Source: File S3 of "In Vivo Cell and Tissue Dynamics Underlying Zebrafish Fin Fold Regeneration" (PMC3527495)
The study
The authors cut the tail fin fold of anaesthetised zebrafish larvae at 2 days post-fertilization with a scalpel and film living transgenic animals to describe how epidermis and mesenchymal cells behave during wound healing and regrowth. The fin fold is a thin appendage with a middle layer of mesenchyme between epidermal layers.

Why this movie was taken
It is part of the basic description of the first hour after amputation, alongside movies of actin and myosin reporters. The larva is a ctnna-Citrine gene-trap transgenic, in which the adherens junction component alpha-catenin is fluorescent (shown in grey). Single panel, one amputated larva, anterior to the left. Frames are maximum-intensity projections of confocal z-stacks (20x dipping objective), one per minute; the printed clock runs from 5 to 59 min and should be time after amputation. Scale bar 50 µm.

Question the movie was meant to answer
Where is alpha-catenin found in the fin fold during the first hour after amputation, does its distribution change, and how do the tissue and its cut edge behave?

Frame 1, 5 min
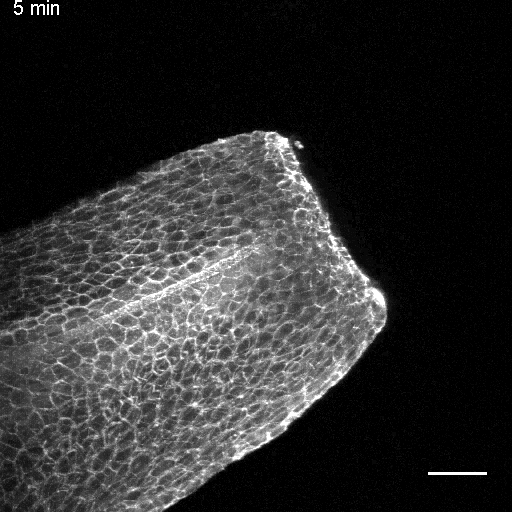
The larval fin fold is two epidermal sheets back to back, each with superficial and basal cells, enclosing a thin matrix space with mesenchymal cells. Alpha-catenin couples cadherin complexes at adherens junctions to actin, so neighbouring cells can hold together and transmit tension. Amputation tests this system: the epidermis loses its continuous distal margin and must seal the stump without tearing. In other wounds, an actomyosin cable or crawling cells can close the gap; this reporter shows junctions, not force or myosin directly.

Five minutes after the cut, the epidermis is still a coherent sheet, with alpha-catenin outlining nearly every cell up to the wound. Overlapping outlines probably come from several cell layers collapsed into the projection. The stronger axial line stopping short of the cut is probably junction-rich midline tissue, perhaps the spinal cord's apical junctions, suggesting that mainly fin fold was removed.

Cells at the cut already form a narrow, crowded rim with strong signal, and tissue bulges at one corner. Early contraction could have gathered the epidermis there, but folded or stacked cells would also add signal, so this does not yet demonstrate alpha-catenin recruitment. Farther in, cells are polygonal or modestly elongated along the body axis, a baseline for judging later deformation.

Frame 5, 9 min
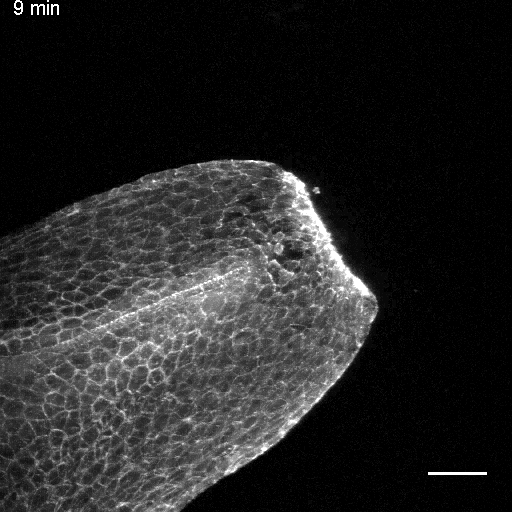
The wound margin contracts along its own length, as if a drawstring were tightening: between 5 and 9 min the cut edge shortens by about a quarter, mostly before 7 min, its corners draw together and round off, and the fin margins bow inward behind them. The compression fades inward, from nearly 30% along the rim to about 17% in the tissue just behind it and only a few percent farther in. The edge is not pulled back; tissue farther in lengthens along the body axis by about a tenth, although a small tilt of the tail could contribute. An actomyosin cable anchored through alpha-catenin junctions would produce this. The study's companion larvae show a bright actin or myosin line on a shortening margin, but this movie shows neither.

Margin cells compact from distinguishable outlines into a dense, nearly continuous alpha-catenin-rich band, mostly by 7 min. Junctions packed or folded together could account for this as well as new recruitment.

Just proximal to the band, near the end of the midline structure, dark spaces appear around 7 min and persist, with rounded profiles and broken-looking outlines beside them. The surrounding tissue is being compressed, so buckling or rounding-up of cells is likelier than tearing by stretch; fluid swelling or local cell damage are alternatives. Elsewhere the sheet stays connected.

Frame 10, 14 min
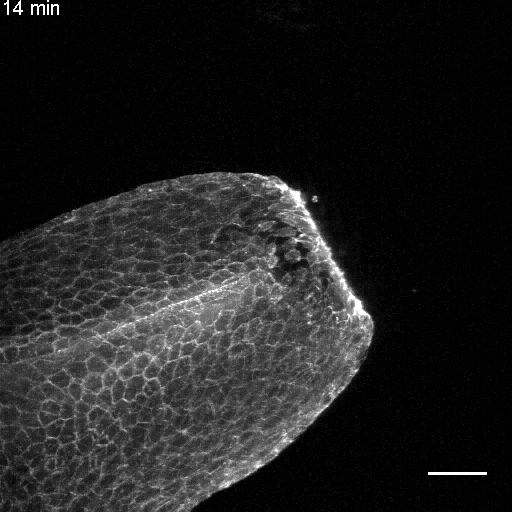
The stump partly relaxes after its fast contraction while it reorganises the tissue behind its edge. From 9 to 14 min, fixed points on the rim move apart by about 10% and the tissue just behind them widens by about 8%, so the drawstring-like shortening is over by about 9 min and some of it is reversed. Tension may have dropped, or compressed cells may be pushing back; the reporter cannot show which.

The broad alpha-catenin-rich band narrows from its inner side, while its outermost few micrometres stay about twice as bright as proximal epidermis. Elongated cell outlines emerge just behind it near one corner. The margin cells are probably flattening or unstacking there, which favours crowding or folding as a source of much of the earlier strong signal, although retained junctional enrichment remains possible.

Next to the end of the midline tissue, the dark spaces enlarge and join, an arm of broken outlines reaches proximally, and from about 11-12 min a rounded cell profile stands mostly ringed by dark space. Cells here have probably lost some contacts or been separated by fluid. Swelling is another possibility: in zebrafish larvae wounded in dilute medium, basal cells swell and then shrink over about 15 min (PMC7721437). The study's myosin-reporter larva shows similar rounded cells behind its margin at these times, which argues against a purely local accident. Farther proximally, the junctional network stays continuous.

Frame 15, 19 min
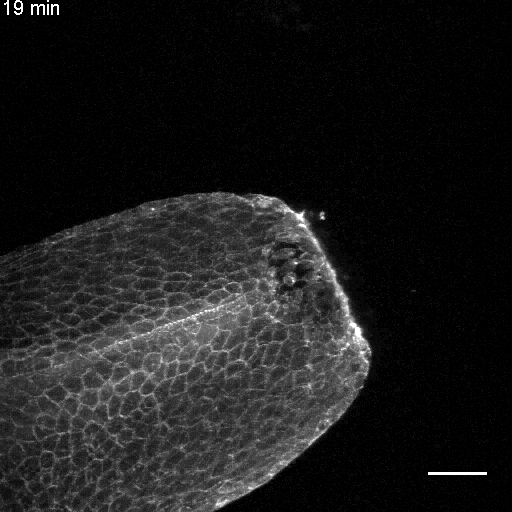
The stump finishes its partial relaxation, and the disrupted patch closes proximally while extending along the inside of the cut edge. Points on the rim move apart by only a few percent more, until about 17 min, and the edge does not retreat toward the midline tissue; the whole-tail shift is drift.

The proximal arm of the disrupted patch fades by about 17 min and a faint junctional network occupies its place, so cells there have probably come back together or neighbours have spread over the gap. Closer to the wound, the dark spaces persist, but the cells between them are spindle-shaped or rounded and often meet at small alpha-catenin-rich points. Separation is therefore partial, probably because fluid or strain opens the spaces while residual adhesions hold. Swollen or dying cells remain possible. From about 16 min a second, dimmer zone with few junction outlines opens directly beneath the rim, between the patch and one corner. Its cells may have flattened or parted, or fluid may be lifting them.

The alpha-catenin-rich rim thins further along the middle of the edge, while signal stays concentrated at the corners, fitting continued unfolding or flattening more than uniform recruitment.

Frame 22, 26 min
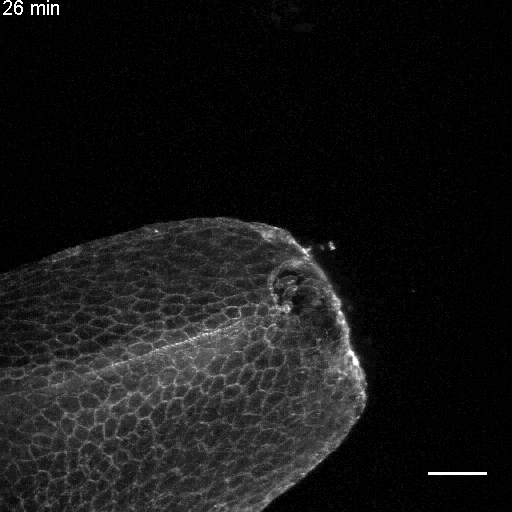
The epidermis is reorganising the damaged patch into a defined, rounded structure rather than closing it. Between about 20 and 23 min, the ragged proximal border becomes a smooth, alpha-catenin-rich arc, and it stays that way to 26 min. Border cells have probably aligned and tightened their junctions under tension, as around a small inner wound. A fold or fluid-filled blister seen edge-on could look the same, and the patch does not clearly shrink, so a purse string is unproven.

The rounded cell seen earlier shifts to the proximal border near the end of the midline tissue, and its profile becomes smaller and brighter. It may be extruding or dying, or neighbours may be drawing it in. Cells remaining in the gaps are curved like the arc, while those just proximal show clearer polygonal outlines, which supports local repair of contacts.

The cut edge starts to shorten again, slowly: points near its two ends draw together by about 6% while its middle bows outward by several micrometres. Slow contraction along the rim could do this, or slack tissue over the patch could be buckling outward. The edge does not retreat; its alpha-catenin remains patchy and strongest at one corner. The tail's swing is whole-tissue movement.

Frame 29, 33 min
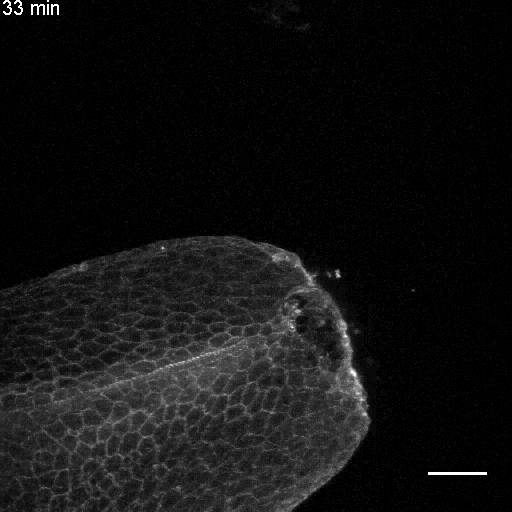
The damaged patch is being remodelled without closing: its proximal part tightens while its open part spreads along the inside of the cut edge. The proximal flank of the arc becomes beaded and is compressed by about 29-31 min, and its curved cells collapse into a compact cluster of alpha-catenin-rich points near the end of the midline tissue. The limb of the arc nearest the cut edge persists as a smooth band. The clustered cells have probably rounded up or crumpled together, concentrating their junctions. Dying or extruding cells would look similar, but none is seen leaving.

Meanwhile the dark spaces enlarge distally and toward the opposite corner, with faint fragments of outline inside. The margin bordering them bulges slightly, with a notch deepening beside it, suggesting a fluid-filled separation or slack, folded epidermis. Because the arc deforms unevenly instead of narrowing as a ring, the inner-wound purse-string reading is weakened.

The ends of the cut edge draw together by another 6% or so without the edge retreating. Tissue just behind the rim narrows by only about 1%, and proximal neighbours remain polygonal and joined, so the slow shortening and the disruption both stay local.

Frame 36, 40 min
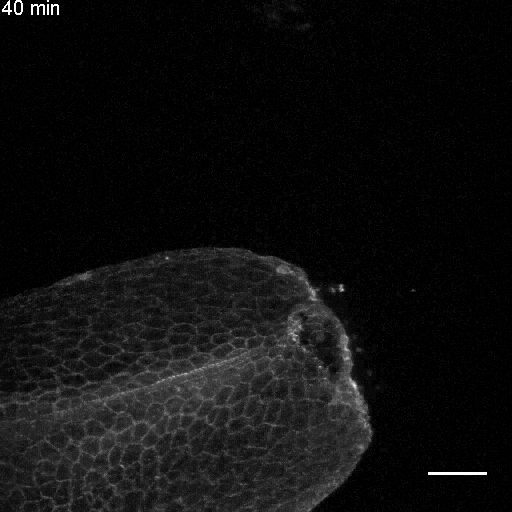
The epidermis is consolidating the disrupted patch into a single, better-bounded pocket under the cut edge, while the margin keeps drawing in slowly. The curved cells at its proximal end flatten into a compact crescent of alpha-catenin-rich points by about 37 min. From 34-37 min a row of similar points appears along the flank facing the intact epidermis, replacing the ragged fragments there. These are probably remnant or clustered junctions where cells have partly detached, or the crumpled rim of a fold; a continuous cable is not seen.

The margin over the pocket stands out between two notches, which deepen while its crest stays level or settles slightly, and a faint rounded outline persists inside. This fits a fluid-filled blister roofed by thin epidermis better than an open hole, though slack tissue gathered between two anchored points could bulge too.

The brightest foci on the cut edge stay about three times as bright as the interior epidermis, so alpha-catenin there dims only in step with the whole tissue. The ends of the edge draw together by about 5%, yet tissue just behind narrows by little more than 1% and proximal cells stay polygonal and joined, so little strain is being passed inward.

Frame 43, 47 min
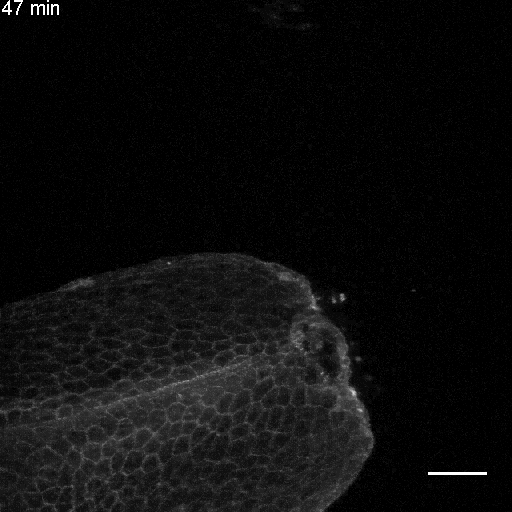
The epidermis is beginning to fill in the pocket under the cut edge from within, while its outer boundary barely changes. The single large dark space of 40 min is reduced by about 43-45 min to a narrower gap along the inside of the margin, with smaller spaces beside it. The faint rounded outline inside becomes clearer and is bordered by hazy alpha-catenin signal. Cells or membrane are probably spreading or settling back across the space, or fluid is draining and bringing the layers together; a shift in the tilt of a folded sheet could look similar.

The row of alpha-catenin-rich points along the flank shortens toward the distal end of the gap, and faint cell outlines now reach the flank, which fits contacts re-forming there. The proximal cluster keeps its sharp points when the overall dimming is allowed for, so its junctions have not dispersed.

The slow drawing-together of the edge stops at about 40 min: the margin still bulges between its two notches, its ends keep their spacing, and proximal cells stay polygonal. Local repair therefore proceeds without further contraction of the stump.

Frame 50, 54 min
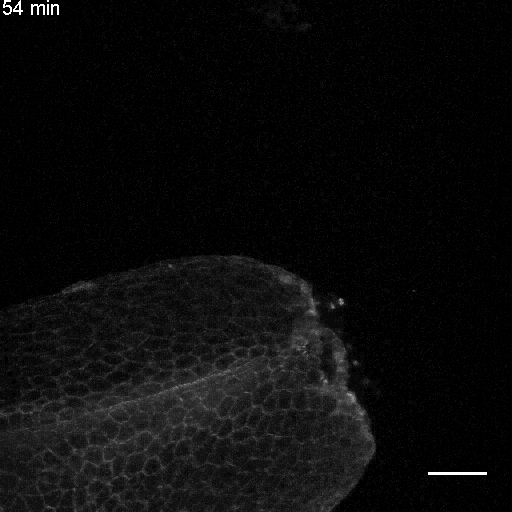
The epidermis is closing the pocket from its proximal side, so the disrupted patch is reduced to a slit beneath the cut edge. The smaller spaces around the rounded outline disappear by about 51-52 min, and that outline merges into hazy alpha-catenin signal beside the proximal cluster. Small polygonal cells now come up to the slit from the midline side, so neighbours have probably advanced and rebuilt contacts, or fluid has drained and let the sheet settle. A fold pressing flat could look similar.

The bulging margin also shortens at one end, where its notch shifts along the edge by more than the tail's slight drift. This favours a deflating blister or slack tissue being taken up over renewed stump-wide contraction, since the corners keep their spacing.

The proximal cluster keeps its alpha-catenin-rich points for most of this interval, with only slight softening by 54 min, and a second small group marks the distal end of the slit. These cells have not yet rejoined the regular network; they may be crumpled or dying. Farther in, the junctional network stays continuous.

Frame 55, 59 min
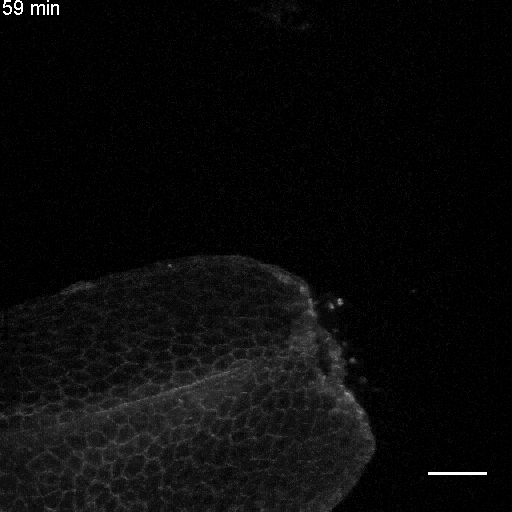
The epidermis continues to close the slit slowly without sealing it: the gap beneath the cut edge becomes shorter and narrower, and its roof settles inward, so the shoulder of the bulge slopes more smoothly into the neighbouring margin. The corners keep their spacing, which favours draining fluid or slack tissue being taken up over renewed contraction of the stump, although a fold pressing flat remains possible.

The proximal cluster loses its sharp alpha-catenin-rich points, mostly from 57 min, leaving haze beside small polygonal cells that reach the slit. Crumpled junctions are probably relaxing or being covered by neighbours, but dimming and focus could contribute.

Over this hour, alpha-catenin stays at cell borders throughout the intact epidermis, and the broad band at the margin narrows to a patchy rim that stays brighter than the interior. The margin contracts within minutes, partly relaxes, draws in again slowly until about 40 min and then holds, while local disruption is repaired, still incompletely.

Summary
The fin fold epidermis responds to amputation as a mechanically joined sheet, in which alpha-catenin links cadherin junctions to actin so that cells can pull without separating. At 5 min its network is continuous up to a crowded, junction-rich rim. By 9 min, and mostly by 7, the cut edge shortens by about a quarter, its corners round off and the rim compacts. The margin then partly relaxes, its rim points moving about 14% apart by 17 min. It draws in again slowly, by about 16%, until about 40 min and then holds, without clear retreat toward the midline tissue.

From about 7 min, a patch beside the end of the midline tissue opens into dark spaces. Its cells partly separate by 14-19 min and form an arc at 23-29 min, whose proximal flank collapses into a cluster near 31-33 min as a pocket spreads under the margin. From about 43 min the pocket fills, leaving a slit at 59 min. Compression, fluid or folding probably opened it, and cell spreading or drainage probably reduced it. The surrounding epidermis stays polygonal and joined.

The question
The movie answers this partly. Alpha-catenin outlines epidermal cells throughout the hour (5-59 min) and marks a strong axial line. Its distribution changes mainly near the wound: the rim becomes a dense band by 7-9 min, narrows from its inner side by 14-19 min and is patchy by 33 min, yet stays nearly twice as bright as the interior. Transient clusters form around the pocket. The edge contracts quickly (5-9 min), relaxes in part (9-17 min), shortens slowly (17-40 min) and then holds, with local disruption still incompletely closed.

The movie does not establish recruitment, because crowding, folding and layers overlapping in the projection also raise signal, and the early rim is saturated. Displayed tissue signal falls by about 70%, probably from bleaching, so only relative levels are informative. It shows neither force nor myosin, and is one larva. The study's actin and myosin reporter larvae do show a bright line along the shortening margin.

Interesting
1. The epidermis opens a pocket beside the end of the midline tissue (7-59 min). The study's myosin-reporter larva also develops rounded cells and gaps behind its margin, largely resolved about an hour after amputation, so this may be a regular part of the response. It could be buckling, a fluid blister or osmotic swelling; basal cells of larvae wounded in dilute medium swell and then shrink (PMC7721437). The change is clear; its cause is not. Cross-sections of the z-stacks, extracellular dye and altered bath osmolarity would distinguish these.

2. The margin lengthens again after its first contraction (9-17 min) and then shortens slowly (17-40 min), while its alpha-catenin enrichment relative to the interior hardly changes. I am fairly sure of the two phases; tension may fall and recover, or the second may be slack tissue gathering over the pocket. Laser cuts along the rim at 7, 15 and 30 min with a myosin reporter would test this.

3. A few alpha-catenin-positive particles sit just outside the margin: one at a corner from 5 min, one along the edge from about 12 min, and fainter ones later. They stay near the stump and do not clearly accumulate. They may be cut debris or extruded cells, but no release is seen. Nuclear and cell-death reporters with faster imaging could trace them.

